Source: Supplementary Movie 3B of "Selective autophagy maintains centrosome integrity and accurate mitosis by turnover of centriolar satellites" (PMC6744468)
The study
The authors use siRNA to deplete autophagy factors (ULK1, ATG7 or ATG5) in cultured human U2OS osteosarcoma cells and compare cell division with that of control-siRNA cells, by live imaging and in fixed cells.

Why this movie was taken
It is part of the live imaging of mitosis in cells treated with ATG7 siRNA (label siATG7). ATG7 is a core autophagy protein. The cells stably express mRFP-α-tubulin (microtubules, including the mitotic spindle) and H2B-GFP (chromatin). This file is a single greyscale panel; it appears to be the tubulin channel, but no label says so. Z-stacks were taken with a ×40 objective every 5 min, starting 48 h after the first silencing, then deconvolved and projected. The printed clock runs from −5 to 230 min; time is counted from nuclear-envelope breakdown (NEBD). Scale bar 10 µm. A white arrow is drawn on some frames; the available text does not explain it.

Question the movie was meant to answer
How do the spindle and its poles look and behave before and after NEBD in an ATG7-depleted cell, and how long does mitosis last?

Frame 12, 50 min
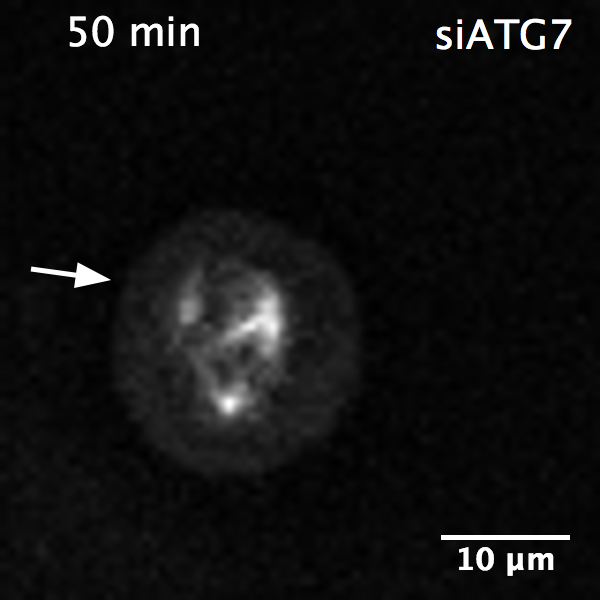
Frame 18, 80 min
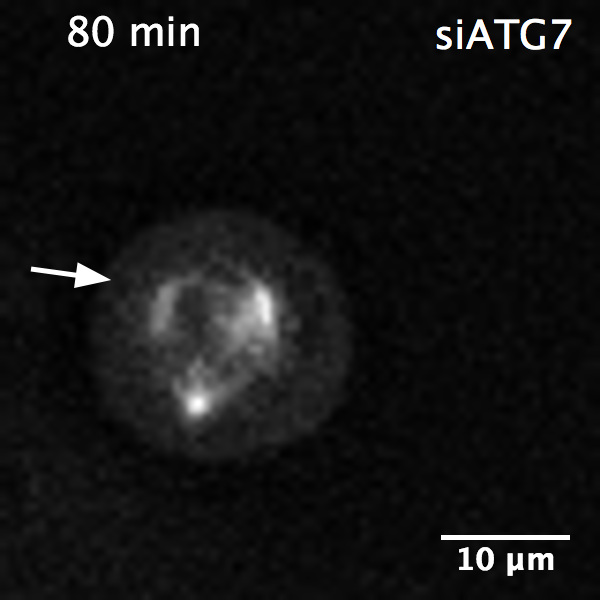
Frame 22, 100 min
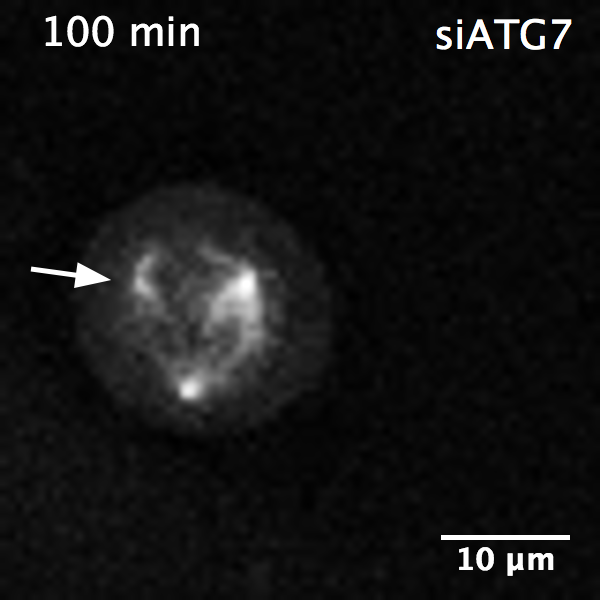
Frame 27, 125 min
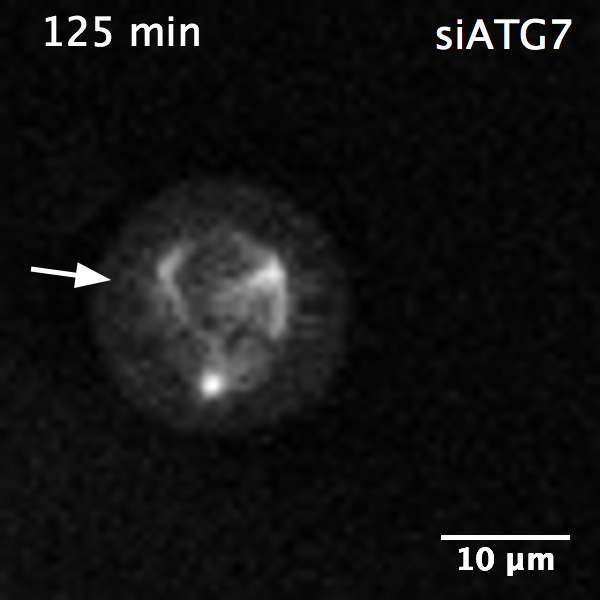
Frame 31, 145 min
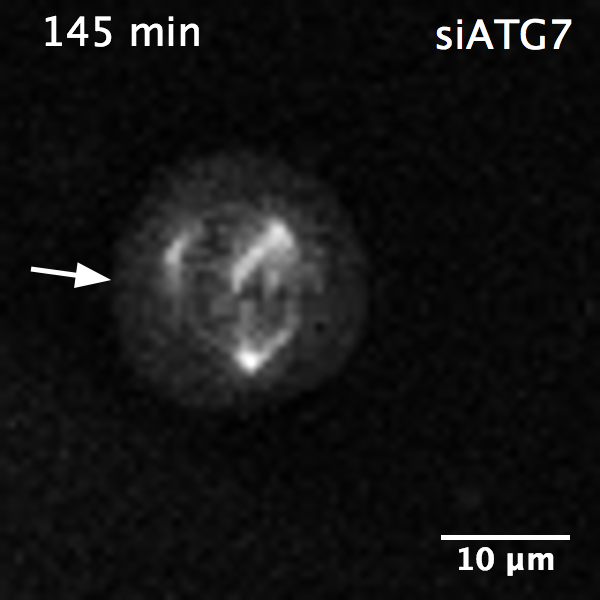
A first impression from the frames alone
The third pole stays a bar, V or crescent for three hours and never matures into a compact focus. Seen: from 50 to 230 min the third site persists but keeps changing between a bar, an inward-opening arc and a V, and it stays dimmer than the other poles. Inference: it may be a centriole-free pole, a fragment with little pericentriolar material, or fibres gathered by motors around chromosomes. The inward-opening shape fits fibres wrapped round a chromosome arm. That such a weak site is neither absorbed nor lost for three hours suggests that its chromosome attachments hold it in place. A focus lying out of the best-resolved depth could also look weak.

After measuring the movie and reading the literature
Extra spindle pole stays weak and broad
In one dividing cell lacking an autophagy protein, an extra spindle pole stays dim and broad for three hours, but healthy control poles are just as broad and bowed, and the paper already attributes such extra poles to broken centrosomes.

What could not be tested comes first: this cell has no centriole or pericentriolar marker, no Z-stack and no perturbation. What the third site is made of, and what holds it, stay inference.

The observation holds for one cell. Two tubulin foci are present before nuclear-envelope breakdown; the upper becomes an irregular mass from 5 min, and a third site stands on the left from 50 min. Faint pieces lie there at 25-35 min, but none at 40 min, so its origin is not traced. In 37 of 37 later frames it is dimmer than the lower pole, at most 0.75 of its height; median height is 2.9 times cytoplasm against 5.2 and 5.4 for the others. It is bowed inward in 35 of 37 frames and compact in only 2. But the upper pole is equally long, and the third site's total tubulin is 0.85 of the lower pole's.

The shape is ordinary. At both ends of a control spindle, 16 of 18 measurements bow inward, at 5.3 x 2.7 um, and control NuMA is curved too. A bar or crescent therefore says nothing about missing centrioles. Dimness is more unusual: the control's weaker pole has at least 0.78 of the stronger one's height in 8 of 9 frames, although one frame gives 0.54. That comparison rests on one control cell.

Movie 3A shows the same cell's chromosomes. Two strong arms and one weak arm lie between the three sites. In an angular test, chromatin is denser on both sides of the third site in 32 of 37 frames, as for the upper pole (32) and lower pole (29). The gap is shallower than at the other poles, and in 9 frames chromatin there is not below the angular median. After 190 min the plate loosens and the lower pole loses its gap. I conclude that it acts as a weak pole; fibres wrapped round an arm are less likely, not excluded.

The siULK1 cell has a diffuse third site but does not repeat the lasting form.

The paper offers the likely cause. It prints this cell in Fig. 1b and finds centrin-free extra poles in some fixed siATG7 multipolar cells: about 27%, or 40% with the mixed class. Other classes keep centrin, so I give a centriole-poor fragment about even odds. Tripolar spindles with acentriolar fragments and adapting chromosomes were filmed after CENP-W loss; force-dependent fragmentation is known in U2OS. What remains new is a descriptive time course of one pole in one cell.

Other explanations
1. Ordinary pole shape, only dimmer. Control poles measured at both spindle ends, frames 4-12 (18 ends, 1 cell): 5.3 x 2.7 um, ratio 2.1, inward 16/18, bend +0.74 um, compact 5/18 (supersedes the patchier). Supp. Fig. 3C also shows crescent NuMA at control poles. So shape is not a sign of a defective pole: about 90% for shape. Dimness is not fully explained: dimmer/brighter control pole is 0.54-0.95, 8 of 9 frames at least 0.78; but one control frame (0.54) falls within the third site's range.
2. Fibres wrapped round a chromosome arm, not a pole. Against: chromatin gap with both flanks denser in 32/37. For: shallow gap; 9/37 frames not below median; green at the site 0.84x cell mean, as at the upper pole (0.82x). About 12%.
3. Extra or split centrosome with centrioles, weak or out of best focus. No Z data; steady dimness in 37 frames argues against defocus alone. About 35%, as an alternative to the centriole-poor cause.
4. Display scaling or saturation as cause of the dimness: within-frame ratios exclude it (about 1%).

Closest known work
Nearest: PMC4198083 (CENP-W; opened in passages): live HeLa H2B/tubulin, a supernumerary pole appears, the spindle becomes tripolar and chromosomes rearrange to fit; 30-35% of cells with extra poles had acentriolar fragments beside poles with normal paired centrioles. Same: live new pole, chromosomes adapt. Different: other trigger and cell line, and the spindle was bipolar first.
PMC6744468 (source, opened): same cell, fragmentation explanation.
PMC3226445 (Aurora-A, U2OS; passages): PCM fragmentation and extra poles depend on Eg5 and kinetochore-microtubule forces; fixed cells in the passages read.
PMC4536468 (opened, keyword search gave nothing; abstract only): unequal centriole number gives unequal half-spindle stability.
PMC2719800, PMC6073210, PMC12121739: abstracts or openings only, not opened.
Left as new: only the three-hour brightness and shape record of one extra pole in one siATG7 cell.

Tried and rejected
Crescent as evidence of a defective pole: rejected by control (16/18 ends inward). 'Two compact poles and one not': only the lower is compact. Radial chromatin profile as proof of polarity: dropped as nearly automatic, replaced by the angular test. First control segmentation (12 ends, some off-pole): replaced by a check. Brightness over time: not used because of possible per-frame scaling. Tracing the site to the upper pole: fails at 40-45 min. Wrapped-arm idea: disfavoured, not excluded.

